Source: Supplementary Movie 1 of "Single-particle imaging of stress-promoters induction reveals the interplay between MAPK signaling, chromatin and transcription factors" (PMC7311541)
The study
The authors use a live mRNA reporter in single budding yeast cells (Saccharomyces cerevisiae, W303) to follow transcription from osmostress promoters under hyper-osmotic stress, which activates the MAPK Hog1.

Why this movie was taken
It illustrates the reporter with the STL1 promoter (pSTL1), placed before 24 PP7 stem-loops at the GLT1 locus. Left panel: PP7-GFP, a constitutively expressed coat protein that binds the stem-loops, as a maximum projection of a Z-stack (six planes, 0.4 µm steps); a site of active transcription would be a bright focus in the nucleus. Centre: Hta2-mCherry, a histone tag marking nuclei. Right: merge, GFP green and mCherry red. The number at upper right is time in minutes, from -01 to +26; 0.2 M NaCl is added at time 0. By the methods, GFP was taken every 15 s and red every minute. No scale bar is visible.

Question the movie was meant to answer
Does the PP7-GFP signal in individual cells change around the salt addition, and if so when, where and in which cells?

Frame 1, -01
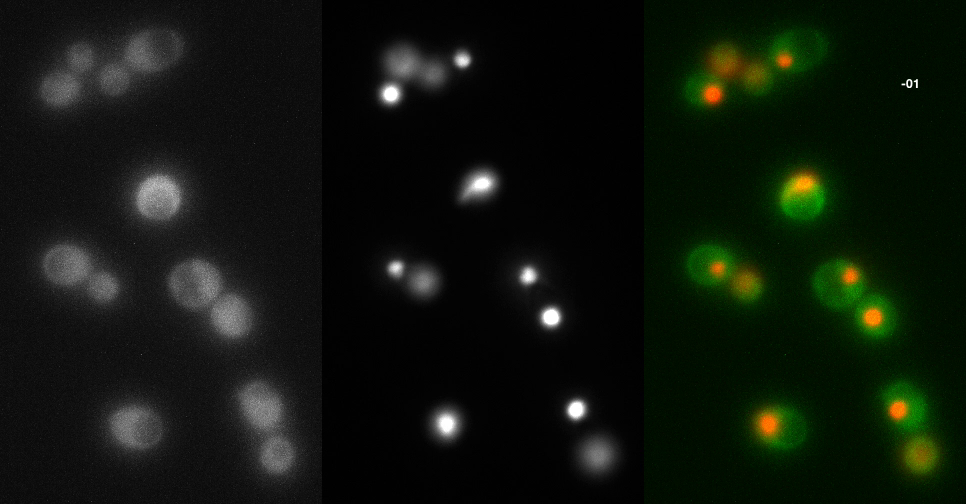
These budding yeast cells are poised before stress, with the STL1 promoter apparently silent. PP7-GFP fills each cell diffusely, and I see no bright nuclear focus in any of the roughly dozen cells. The darker areas inside several larger cells are probably vacuoles, which exclude the coat protein.

STL1 normally encodes a glycerol importer that helps cells recover from water loss. Here its promoter drives a transcript carrying 24 PP7 loops at GLT1. Because the coat protein is always present, a focus would not need new GFP: existing molecules would gather on nascent RNAs wherever polymerases cluster at the locus. From other work, salt draws water out of the cell, sensors activate Hog1 through Pbs2, and Hog1 enters the nucleus to promote transcription with factors such as Hot1. The salt step will test how soon, and in which cells, that chain reaches the gene.

Hta2-mCherry marks compact nuclei in most larger cells. Several small cells, perhaps buds or daughters, show only broad, faint histone signal, probably because their nuclei are out of focus. One bright cell has a teardrop-shaped nucleus, possibly stretching during division or overlapping another, so cell-cycle stages may differ before salt arrives.

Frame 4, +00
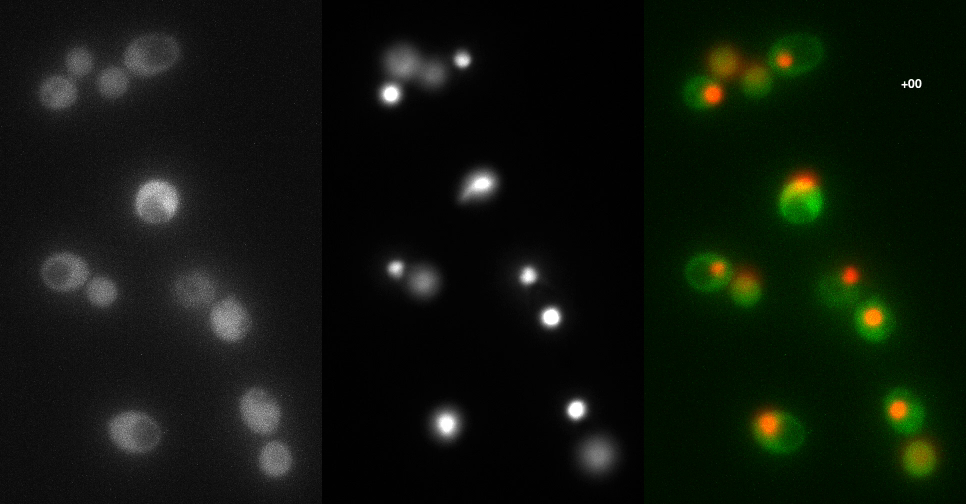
Salt has just arrived, and the first response is probably physical: water leaving the cells, before any detectable STL1-driven transcription. PP7-GFP outlines look slightly smaller and crisper in several cells only in the last step, and the vacuole in the large cell of the left-hand mother-bud-like pair now stands out as a compact, sharply bounded dark area. Water loss would shrink the cell and concentrate the cytoplasm around the vacuole, although a focus shift as medium flows in could sharpen these edges too.

One large cell abruptly loses much of its PP7-GFP signal while its attached neighbour stays bright. That is too sudden for protein turnover; the cell may have tilted out of focus or leaked its contents. Its unchanged histone signal cannot decide this, because the Hta2-mCherry image appears not to have been refreshed.

No cell shows a nuclear PP7 focus. That fits the known sequence, in which Hog1 must first be activated and enter the nucleus.

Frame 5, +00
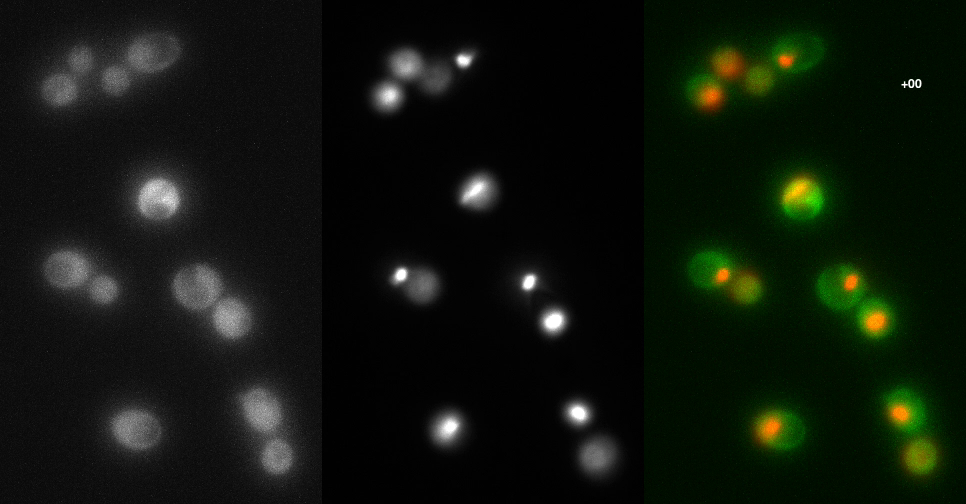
The cells are now under osmotic compression, before any STL1 response is visible. Outlined by PP7-GFP, eleven of the twelve cells cover clearly less area than before salt, by about a sixth in a typical cell. That is what water leaving the cytoplasm would produce, and it is too widespread to be one cell slipping out of focus.

The nuclei respond less uniformly. In the left pair's larger cell, the central pair's larger cell and the bottom cell, Hta2-mCherry becomes more elongated, as if the nucleus were squeezed or buckled within a smaller cell. In the bright cell it is a slanted streak over a hazy glow. Most nuclei do not measurably shrink, and several blur and broaden, so a focal shift is mixed in and nuclear volume cannot be judged.

The cell that had dimmed has regained its PP7-GFP. That rules out the leak I considered earlier and leaves a transient loss of focus.

PP7-GFP still forms no distinct nuclear focus, so transcription from pSTL1 remains undetected.

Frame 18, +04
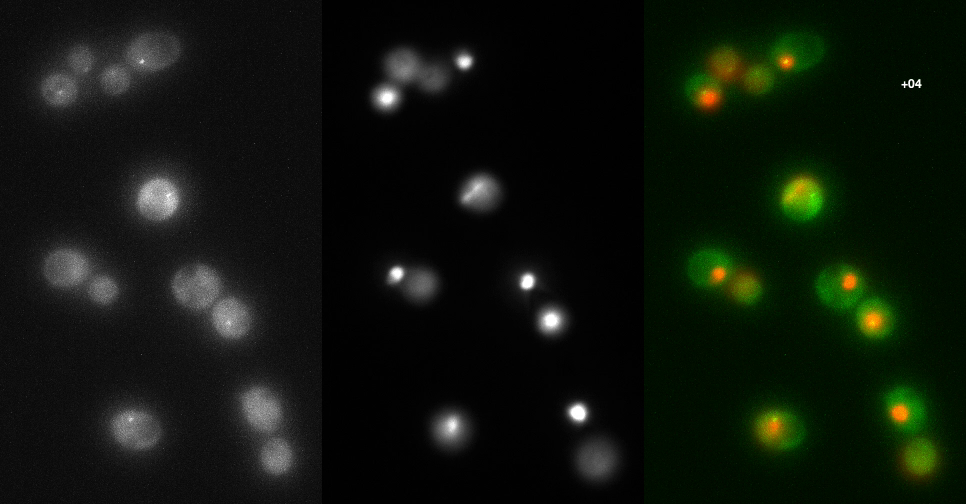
The stress signal has now reached the gene: pSTL1 is firing in some cells. PP7-GFP gathers into small bright foci in four cells: the large cell of the upper cluster, its lower-left neighbour, the smaller cell of the central pair and the single cell near the bottom. Fainter points may be starting in others. These foci overlie or adjoin the Hta2-mCherry nucleus, as nascent transcripts at one locus should. None is clear at +02; the upper large cell, the bottom cell and the small central cell all show one at about +03, and the lower-left cell follows by +04. No single cell leads, as expected if one signal reaches them all together.

The lag of about three minutes probably covers Hog1 activation and nuclear entry, promoter opening and synthesis of the loops. In other work, nuclear Hog1 peaks 3 min after 0.1 M NaCl and 5 min after 0.4 M (PMC3835318), so the first foci appear about when Hog1 should be arriving. GLT1 is long, so several polymerases can carry loops at once, brightening the focus. The remaining cells, including both of the lower-right pair, show no clear focus, perhaps through slower promoter opening or position outside the Z-stack.

The cells are still compressed, with outlines well below their size before salt, so transcription begins long before water balance is restored.

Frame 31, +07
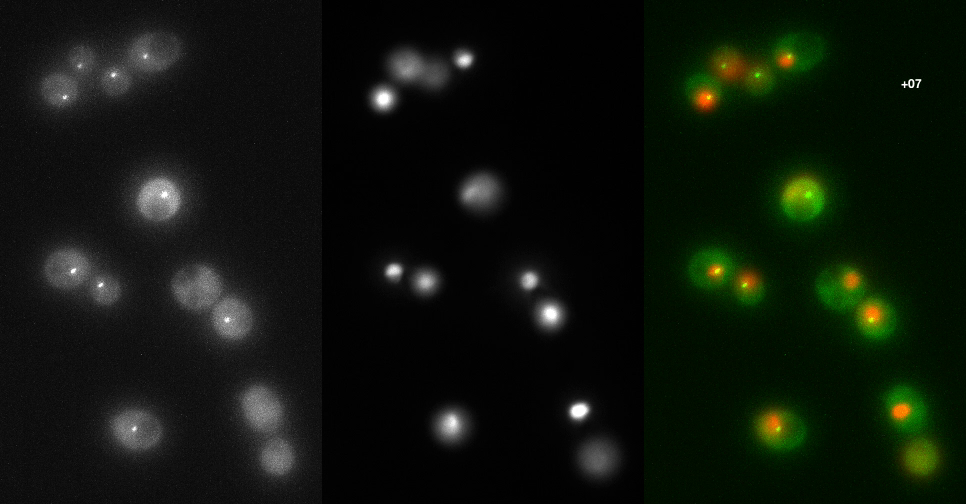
PSTL1 is now active in most of the cells: nine of the twelve carry a PP7-GFP focus. The group fills in quickly. Both small cells of the upper cluster, the larger cell of the left pair and the bright cell gain foci within the +04 minute, and the left pair's smaller cell follows at +05. Nine loci therefore start within about two minutes of each other, which suggests a signal that reaches these cells almost together. The small spread left over probably reflects promoter opening, through chromatin remodelling and chance transcription factor binding. The bright cell's focus comes and goes between frames, probably as the locus moves in depth.

Foci in early responders such as the bottom cell persist, and that of the upper cluster's lower-left cell brightens, consistent with more polymerases loading. Persistence alone does not prove continued initiation, because each nascent RNA should keep its loops at the locus while polymerase crosses GLT1.

Three cells stand apart. The central pair's larger cell shows at most a faint point at its nucleus by +07, and both lower-right cells show nothing. Two of these three have reasonably sharp Hta2-mCherry nuclei, so a locus outside the Z-stack, which I suggested earlier, now seems less likely for them than delayed promoter activation.

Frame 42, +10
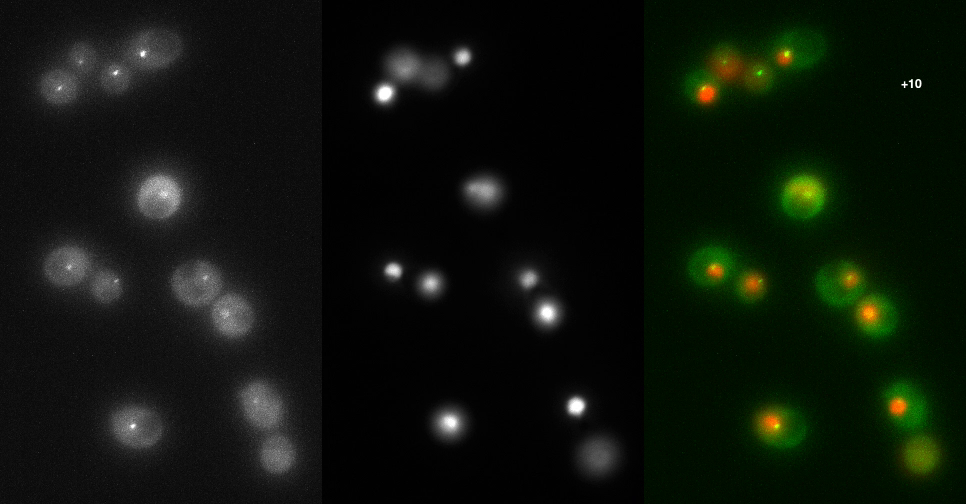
Individual pSTL1 loci are now diverging: some are losing nascent RNA while others stay strong or are only starting. Several foci peak around +08 to +09 and then weaken by +10, in both cells of the left pair, the smaller cell of the central pair, and the lower-left and uppermost small cells of the upper cluster. Those in the bottom cell, the upper cluster's large cell and its small right-hand neighbour remain strong or still brighten, so bleaching of the coat protein cannot be the main cause. Several dimming cells keep compact Hta2-mCherry nuclei, so defocus is also unlikely to explain them all. The bright cell's focus flickers from frame to frame, so its trend cannot be read.

Probably fewer polymerases are initiating at the fading loci while those already on GLT1 finish and release their RNAs. That could be a pause between bursts, or the start of shutdown as cells regain size, which has begun: a typical outline has recovered about half of its loss.

The late loci are now starting. The central pair's larger cell has a clear focus beside its nucleus, and the larger lower-right cell has gained a small one since about +09. This supports delayed promoter activation in both. Its small neighbour still shows none.

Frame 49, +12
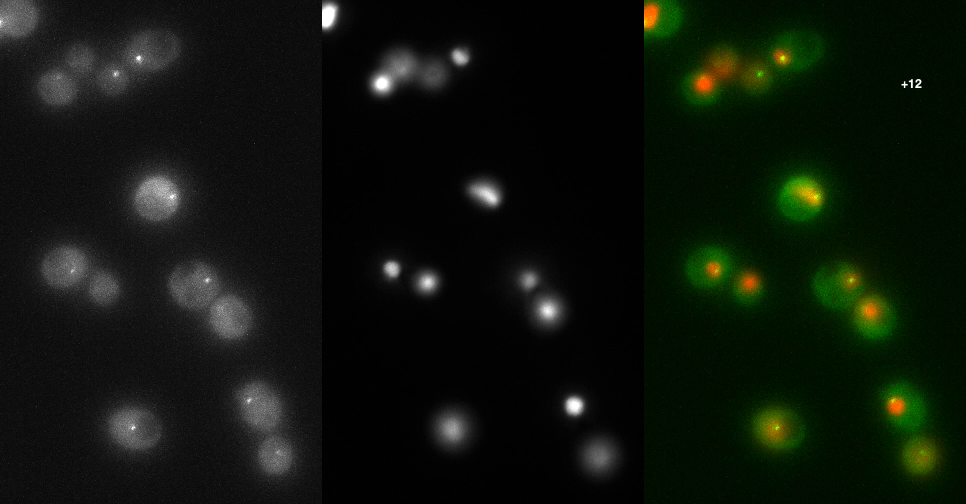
The pSTL1 response has now reached the slowest cells while it winds down in several early ones. The larger lower-right cell's PP7-GFP focus, small at +10, brightens to its peak by +12. Its small neighbour gains a weak but distinct point over its blurred nucleus from about +11, so all twelve cells have now fired. In the larger cell Hta2-mCherry is sharp both before and after, so delayed promoter activation is the likelier explanation there.

The left pair's smaller cell and the upper cluster's uppermost small cell lose their foci by about +11, and the smaller central cell's is gone by +12. The upper cluster's lower-left cell keeps a faint one and the left pair's larger cell about half its peak. These loci have probably released most of their nascent RNAs without enough new initiation to replace them. The upper cluster's large cell and its small right-hand neighbour, the bottom cell and the late-starting central cell stay active, so the response differs in duration as well as onset.

The bright cell's focus is distinct again, at one end of a sharply elongated nucleus, so focal depth probably contributes to its flicker.

Cell outlines are now close to their size before salt. A new cell settles at the edge of the field around +11 to +12 with a bright spot of its own, but its earlier history is unknown.

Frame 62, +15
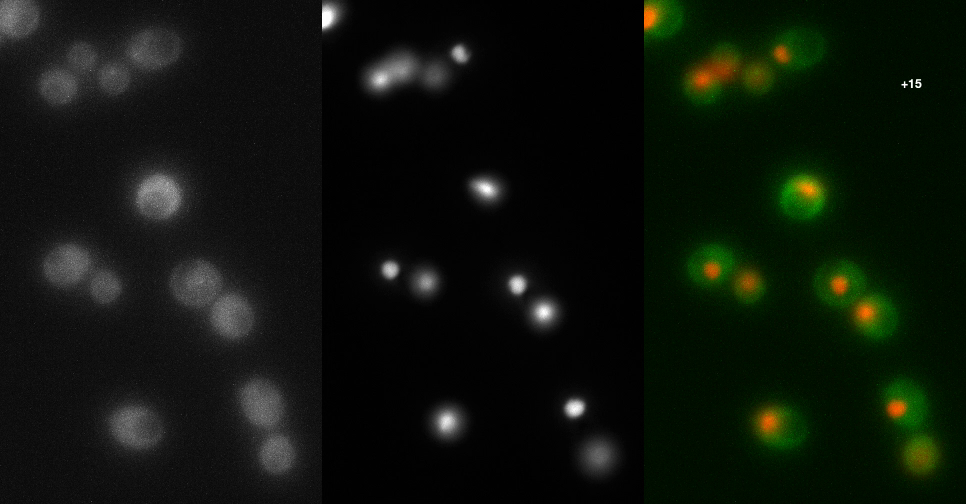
PSTL1 transcription is now shutting down across nearly the whole group; by +15 only the upper cluster's large cell keeps a weak PP7-GFP focus. The small lower-right cell loses its focus by about +13, followed within the +13 minute by its larger neighbour, the left pair's larger cell and the upper cluster's lower-left cell. The bright cell's is gone by about +14. The upper cluster's small right-hand cell, the central pair's larger cell and the bottom cell fade more gradually to traces or nothing at +15. Diffuse PP7-GFP remains, and the Hta2-mCherry nuclei of the bottom and central cells become sharper, so neither coat-protein loss nor defocus explains this.

The pulses differ greatly in length: the bottom cell was active for about 11 to 12 minutes, the larger lower-right cell for about four, and its small neighbour for one or two. Late loci did not get a full-length pulse of their own, which favours the shutdown I proposed earlier over independent pauses between bursts.

The movie itself shows what could end the signal: a typical cell is back to its outline before salt by about +15, so the osmotic imbalance has largely been corrected as transcription stops. In other work, Hog1 nuclear accumulation tracks the recovery of cell volume (PMC3835318). Initiation would stop while the last polymerases finish GLT1 and release their RNAs. Hog1 itself is not visible here.

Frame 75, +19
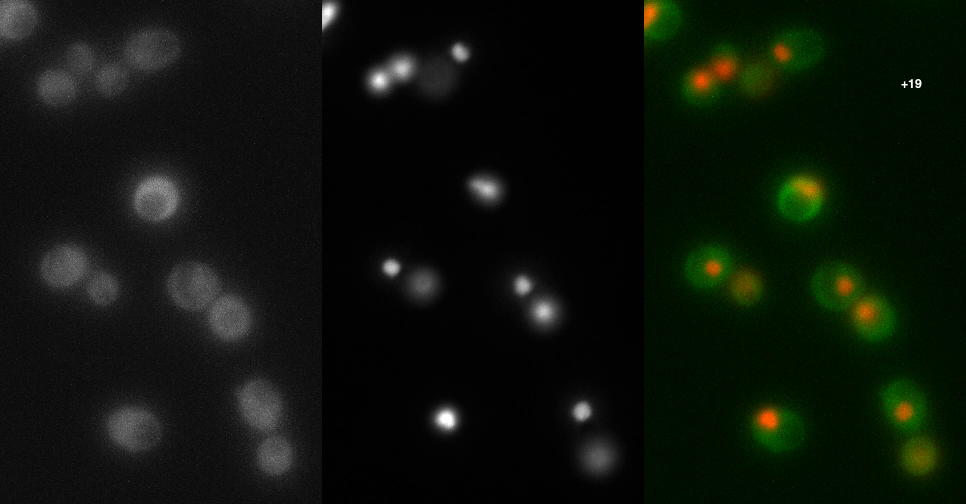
The last active pSTL1 locus now goes quiet. The upper cluster's large cell, one of the first to fire, keeps a weak but distinct PP7-GFP focus beside its nucleus through +16 and +17, loses it at about +18, and shows none at +19. Its locus was therefore active for about 15 minutes, longer than any other in the group. Because each RNA should stay attached while polymerase crosses GLT1, the weak tail may be the last few polymerases finishing, or a little late initiation.

No other cell regains a clear focus. Random pauses would be expected to let at least one of these loci restart in four minutes, so the shared silence further favours loss of the activating signal. The cells now match or exceed their outlines before salt. If the salt remains in the medium, as the protocol implies, they have adapted rather than been relieved of stress, probably with retained glycerol balancing the outside osmolarity and Hog1 activity falling.

The bottom cell, one of the strongest responders, is a good test: its Hta2-mCherry nucleus sharpens by about +17, yet no focus appears. The nuclei of the upper cluster's right-hand small cell and the left pair's smaller cell blur, so their silence is less certain.

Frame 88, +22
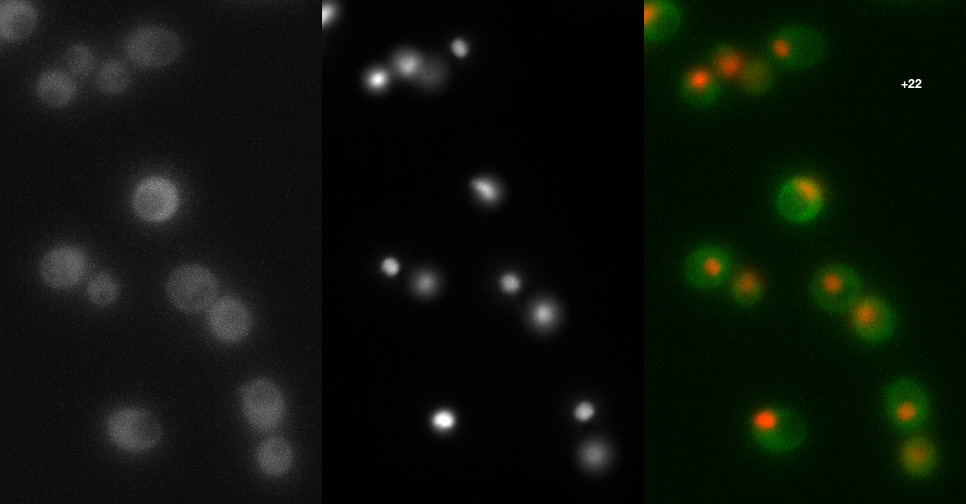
The pSTL1 locus stays silent through +22: no cell regains a convincing PP7-GFP focus, extending the complete quiet to about four minutes and to about seven in most cells. The left pair's smaller cell and the upper cluster's right-hand small cell, whose silence was uncertain while their nuclei were blurred, now show more compact Hta2-mCherry signal and still no focus. The cells hold their recovered size, so they probably remain osmotically adapted, although Hog1 and glycerol are not visible here.

The nucleus of the central pair's larger cell moves away from its neighbour toward the cell's middle and slightly beyond, while the cell body barely moves. It had already been near the middle at about +16 before drifting back toward its neighbour at +18, so it is wandering rather than being driven one way. Microtubule forces or a shifting vacuole could move it. In the upper cluster, one small cell's nucleus blurs while the adjacent one sharpens, suggesting that nuclei or cells also shift in depth independently.

The bright cell's vacuole is less distinct than it was earlier, perhaps because the vacuole or the focus has shifted.

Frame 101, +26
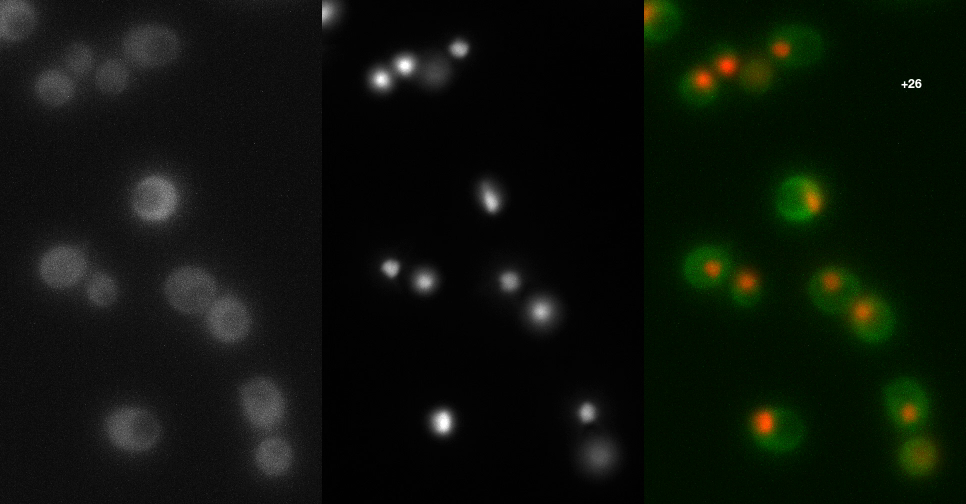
PSTL1 stays off to +26: no cell regains a clear PP7-GFP focus, so the whole group has now been silent for about eight minutes and most cells for about eleven. The left pair's smaller cell and an upper-cluster small cell bring their Hta2-mCherry nuclei into sharper view, yet show no focus. Across this group the promoter gave one transient pulse per cell. Nine onsets fell between +03 and +05 and three were later, up to about +11; the ends ranged from about +11 to +18. That fits a common Hog1 signal that rises fast and then fades with adaptation, read out by promoters that open and close with some independence.

Growth seems to be resuming. Several cells now exceed their outlines before salt, and the left pair's larger cell appears to push out a small bud from about +23 onward, a step in other work delayed while Hog1 is active. It is faint, so I hold this as probable.

The bright cell's nucleus turns to a steeper angle between about +22 and +23 and keeps turning slowly, lying along the cell edge beside the dark vacuole. It stays elongated without separating into two, so the division I first suggested now seems less likely than a nucleus pressed against the vacuole.

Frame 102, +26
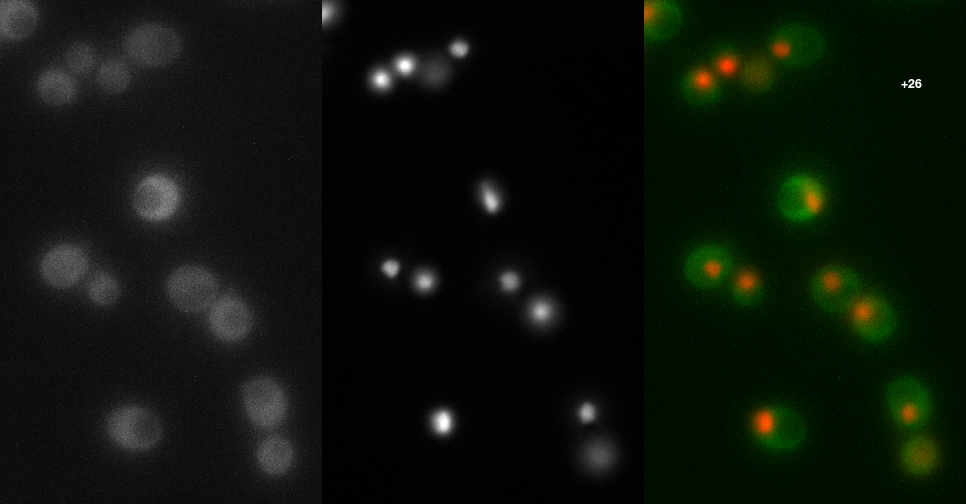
The cells did not visibly change in this last short step: pSTL1 remains silent, with PP7-GFP diffuse in every cell and no nuclear focus. All the cells shift together by the same small amount, so this is drift rather than movement or a volume change. The Hta2-mCherry image appears not to have been refreshed, so it adds nothing new about the nuclei.

The movie therefore ends with the cells still holding their coat protein but without detectable nascent RNA at the locus, consistent with adaptation to the salt. This silence has a limit: one or two loop-bearing transcripts might not stand out from the diffuse PP7-GFP, so weak residual initiation cannot be excluded. It also says nothing about reporter RNAs already released, which could persist in the cytoplasm as single molecules too faint to see here.

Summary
Water loss from salt activates Hog1 in budding yeast, as known from other work, and Hog1 switches on pSTL1. Here polymerases at GLT1 carry nascent RNAs with PP7 loops, and existing PP7-GFP gathers on them as a nuclear focus.

Before salt the locus was silent. Within about a minute of salt, cell outlines shrank by about a sixth in area, as water loss predicts. The first foci appeared together at about +03 in the upper cluster's large cell, the bottom cell and the small central cell, and nine of twelve cells were active by +05. The larger lower-right cell followed from about +09, the central pair's larger cell clearly by +10, and the small lower-right cell weakly at +11 to +12. Early loci were fading by +10. Most foci were gone by +15, when a typical cell had regained its size; the last, in the upper cluster's large cell, ended at about +18. None returned by +26.

Each locus therefore gave one transient pulse. The near-simultaneous early onsets suggest a common signal, and the late ones a slower promoter. The end probably reflects falling Hog1 activity as cells adapted, though neither Hog1 nor glycerol was visible.

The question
The PP7-GFP signal does change after salt. It forms one focus over or beside the Hta2-mCherry nucleus in all twelve original cells, though only weakly and for one or two minutes in the small lower-right cell. The frame at -01 shows no foci, +04 shows the early responders, +12 shows strong and late foci beside cells already dark, and +19 and +26 show silence.

The movie answers when, where and in which cells clearly for strong transcription. It answers only partly for weak transcription, since one or two RNAs could hide in the diffuse PP7-GFP. Without a no-salt control or a Hog1 mutant, the link to salt and Hog1 rests on timing and other work. A companion movie of the same reporter with Hog1 labelled supports it: there nuclear Hog1 rises within about two minutes and falls back between about +10 and +18, while foci become fewer.

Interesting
Attached cells respond at different times. The central pair's smaller cell fires at +03 and its larger partner clearly only by +10, in the same medium. This points to differences within each cell, in Hog1 activation or chance promoter opening. I am fairly sure of the delay, but not of its cause. In the study's companion movie of diploids with two differently marked pSTL1 loci, some cells light one locus minutes before the other, which favours chance at the promoter itself. Imaging Hog1 entry in the same cells as two loci would weigh the two.

Late loci stay active more briefly: about four minutes in the larger lower-right cell and one or two in its neighbour, against 11 to 12 in the bottom cell and about 15 in the upper large cell. A closing signal, coinciding with recovered cell size, may cut them short. Confidence is moderate, with so few cells and with ends spread from about +11 to +18. Raising salt again, or prolonging Hog1 activity, should lengthen late pulses.

Some foci lie at the nuclear edge, as in the bright cell and the larger lower-right cell at +12. The active locus might sit near nuclear pores: in other work, native STL1 is held at the nuclear periphery by Hog1, and pore proteins bind its promoter under stress (PMC3682539). The reporter sits at GLT1, so this may not carry over. Confidence is low, because this is a projection and histone images are less frequent. A nuclear-pore marker in three dimensions, with tethering mutants, would test it.

